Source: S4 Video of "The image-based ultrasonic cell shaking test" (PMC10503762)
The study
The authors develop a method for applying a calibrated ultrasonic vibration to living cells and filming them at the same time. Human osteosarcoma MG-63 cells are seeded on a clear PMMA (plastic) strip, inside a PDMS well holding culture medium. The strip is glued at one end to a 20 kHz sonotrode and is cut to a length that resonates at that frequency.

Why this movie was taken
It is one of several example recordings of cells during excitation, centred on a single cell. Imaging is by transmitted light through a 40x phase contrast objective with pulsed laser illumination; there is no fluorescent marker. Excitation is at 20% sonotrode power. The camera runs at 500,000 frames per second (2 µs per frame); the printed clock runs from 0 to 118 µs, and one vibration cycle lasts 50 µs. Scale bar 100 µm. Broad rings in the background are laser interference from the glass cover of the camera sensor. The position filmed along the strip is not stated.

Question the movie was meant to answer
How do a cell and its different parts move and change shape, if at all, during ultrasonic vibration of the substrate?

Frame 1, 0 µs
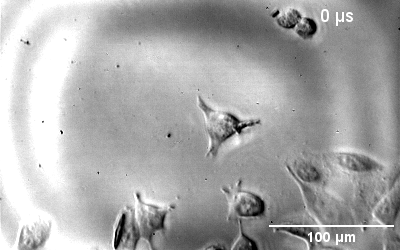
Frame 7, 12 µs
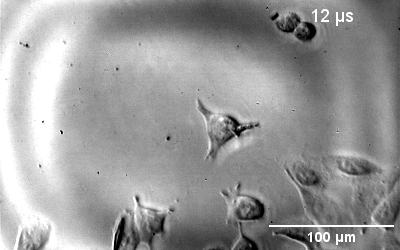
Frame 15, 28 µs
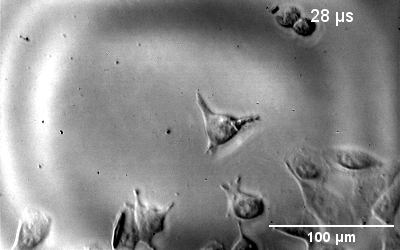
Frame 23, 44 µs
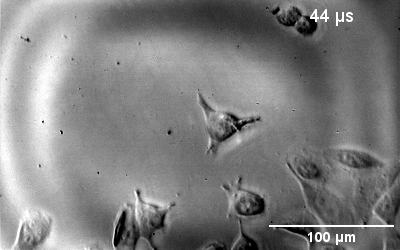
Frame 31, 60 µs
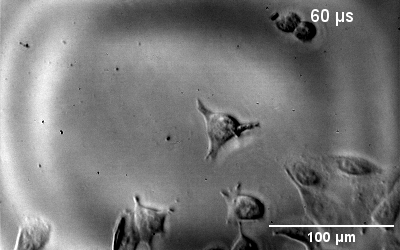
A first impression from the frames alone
At 20 kHz the body moves about half as far as its own arms and about a fifth of a cycle later, suggesting mainly viscous coupling. Frames: debris and arm tips travel about 6.5 µm peak to peak. The body travels about 3 µm and turns about 10 µs later, in both cycles. Inference: this pair of values is informative. A simple first-order follower, or a passive particle in the oscillating fluid layer, that lagged by about 72 degrees should keep only about 0.3 of the amplitude, yet the body keeps nearly 0.46. Treating the body as a lumped mass tied to the plastic, the same values give a coupling that is mostly loss (viscous), with little elastic part. The body would then slide viscously over its base while inertia carries it through the turn. This contrasts with the mainly elastic rounded cells cited in the notes. The model ignores the late-moving medium, so it is only a starting estimate.

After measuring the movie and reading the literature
Shaken cell body trails its own arms
When the plastic under a cell is shaken 20,000 times a second, this cell's thick body moves about half as far as its right arm and a fifth of a cycle later; the delay is already in the source paper, and the suggestion that the cell acts more like a thick liquid than a spring depends on a model and on cell heights nobody measured.

What cannot be tested here comes first. Cell height was not measured, and there is no change of viscosity, frequency, power or cytoskeleton, so cause is inferred. Half amplitude with a lag of a fifth of a cycle appears in 2 of 14 attached bodies in five movies (S4 centre, S6); 6 of 14 are clearly reduced and late, 8 of 14 nearly follow the plastic.

In S4 the plastic swings 6.5 µm at 20 kHz. The right arm matches it; the other two tips reach 0.80-0.90 with some tracking jumps. Patches inside the body move 0.47 (SD 0.01) as far and 73 deg (SD 4) later, the same in both halves of the film, and synthetic rigid motion is recovered almost exactly. The observation is confirmed.

The S6 body is similar but noisier (0.49 SD 0.05; 77 SD 11 deg). The S1 cell that the authors plotted gives 0.77 and 56 deg. Against any general rule, the lone S2 spindle keeps 0.99 at 13 deg and two compact S1 cells keep full amplitude at 12-18 deg. Neither isolation nor compact outline alone predicts the effect.

The movies contain a fluid reference. Specks with small, late motion in S4 and S6 fall near the curve for particles above an oscillating wall, although one poorly fitted S2 speck does not. At this body's lag that curve gives 0.28, not 0.47, so attachment, not the medium, carries the body.

The viscous reading is partly supported. A bare lumped mass gives loss tangent 5.7, and with fluid load 2.4-3.5. Across 77 patches, lossy slabs fit the path from arm to body best (median misfit 0.03), ahead of the fluid layer (0.04), elastic slabs (0.07-0.10) and a purely viscous mass (0.08). But the bare lumped model gives an impossible negative stiffness in 3 of 14 bodies. The reader's argument also has a flaw: a mass on a purely viscous link is a first-order follower, so extra amplitude points to a small elastic part, geometry or fluid load. Sliding over the base is not shown. I put mostly lossy coupling in this cell at 0.65.

The source reports the 'high phase lag', names inertia, and plots a smaller, later S1 body in Fig 18; Figs 1, 9, 17, 19 and the reviewer response add no viscoelastic reading. Colon cancer cells vibrated near 32 kHz were already found more viscous than elastic with the same kind of model. What is new is small: the in-plane S4 and S6 values and the fluid reference.

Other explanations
1. Passive carriage by the fluid layer, about 0.05. Against: at 73 deg the layer predicts 0.28, observed 0.47; all 14 attached bodies lie above the Stokes value at their own lag. Reference specks, inferred to be in the medium: S4 0.157/100 and 0.079/132 deg (predicted 0.175, 0.10), S6 0.33/62 (0.34), loose-looking S5 cells 0.17-0.21/87-88 (0.22). Against that reference: an S2 speck at 0.05/95 (predicted 0.19, poor fit, 0.91).
2. Tracking, halo or lens artefact, about 0.05. Against: internal patches agree, synthetic control unbiased. Remaining: projected, refractive texture.
3. Mainly elastic (soft or higher mode), about 0.1. For: such roots exist. Against: path misfit 2-4 times worse, and the predicted lags beyond 90 deg inside the body were not recorded in the central-cell list.
4. Geometry: three-arm drive, rocking and height set the numbers, about 0.4 that the loss tangent changes substantially; overlaps with the best reading. For: graded arm roots, wide spread among bodies.
5. Authors' cause, nuclear mass plus no neighbours: inertia is required by every model, but isolation is not sufficient, since the lone S2 spindle keeps 0.99 at 13 deg.
6. Height alone: untested; compact S1 cells at 1.00-1.01 and 12-18 deg speak against bulk shape as the sole cause.

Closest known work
Nearest observation: PMC10503762 (source, opened) - body lag and smaller amplitude plotted for S1, inertia named, no viscoelastic reading.
Nearest interpretation: PMC6481704 (opened) - adherent HT-29 cells on vertically vibrating pedestals near 32 kHz; cell-to-support amplitude ratio and phase put into a Kelvin-Voigt lumped mass; loss tangent 1.88 live, 4.32 fixed, more viscous than elastic. Differs in vertical picometre motion, optical path readout and cell line.
PMC7393350 (opened): same method over the cell cycle. PMC10209042 (opened): HeLa G proportional to (-i w)^1/2 up to 10 kHz, which implies comparable loss and storage (inference), less lossy than my fits and so partly against them. PMC3948700 (opened): elastic finite-element nuclear motion at 30-100 Hz.
Left as new: in-plane, image-resolved transfer ratios in S4 and S6, suspended specks as a fluid reference, and the spread over 14 bodies.

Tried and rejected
- First S6 reference patches failed to lock (explained variance 0.05); replaced by a debris speck at 5.04 px. S6 ends in a black frame, so frames 1-45 were used. Repeating the S6 body over reference frames gave SD 0.05 and 11 deg, worst explained variance 0.54, so S6 is less secure than S4.
- Two specks first taken as substrate debris were fixed dust, and one was suspended.
- A whole-body patch including edges gave lag 51 deg; not used because it mixes body and arm.
- A full grid over five movies returned nothing; boxes were then chosen by hand, so the 14 bodies are not an unbiased sample.
- Elastic slab roots and passive fluid carriage fit the central cell worse. Nine searches found no later paper quantifying cell-body transfer in this assay.

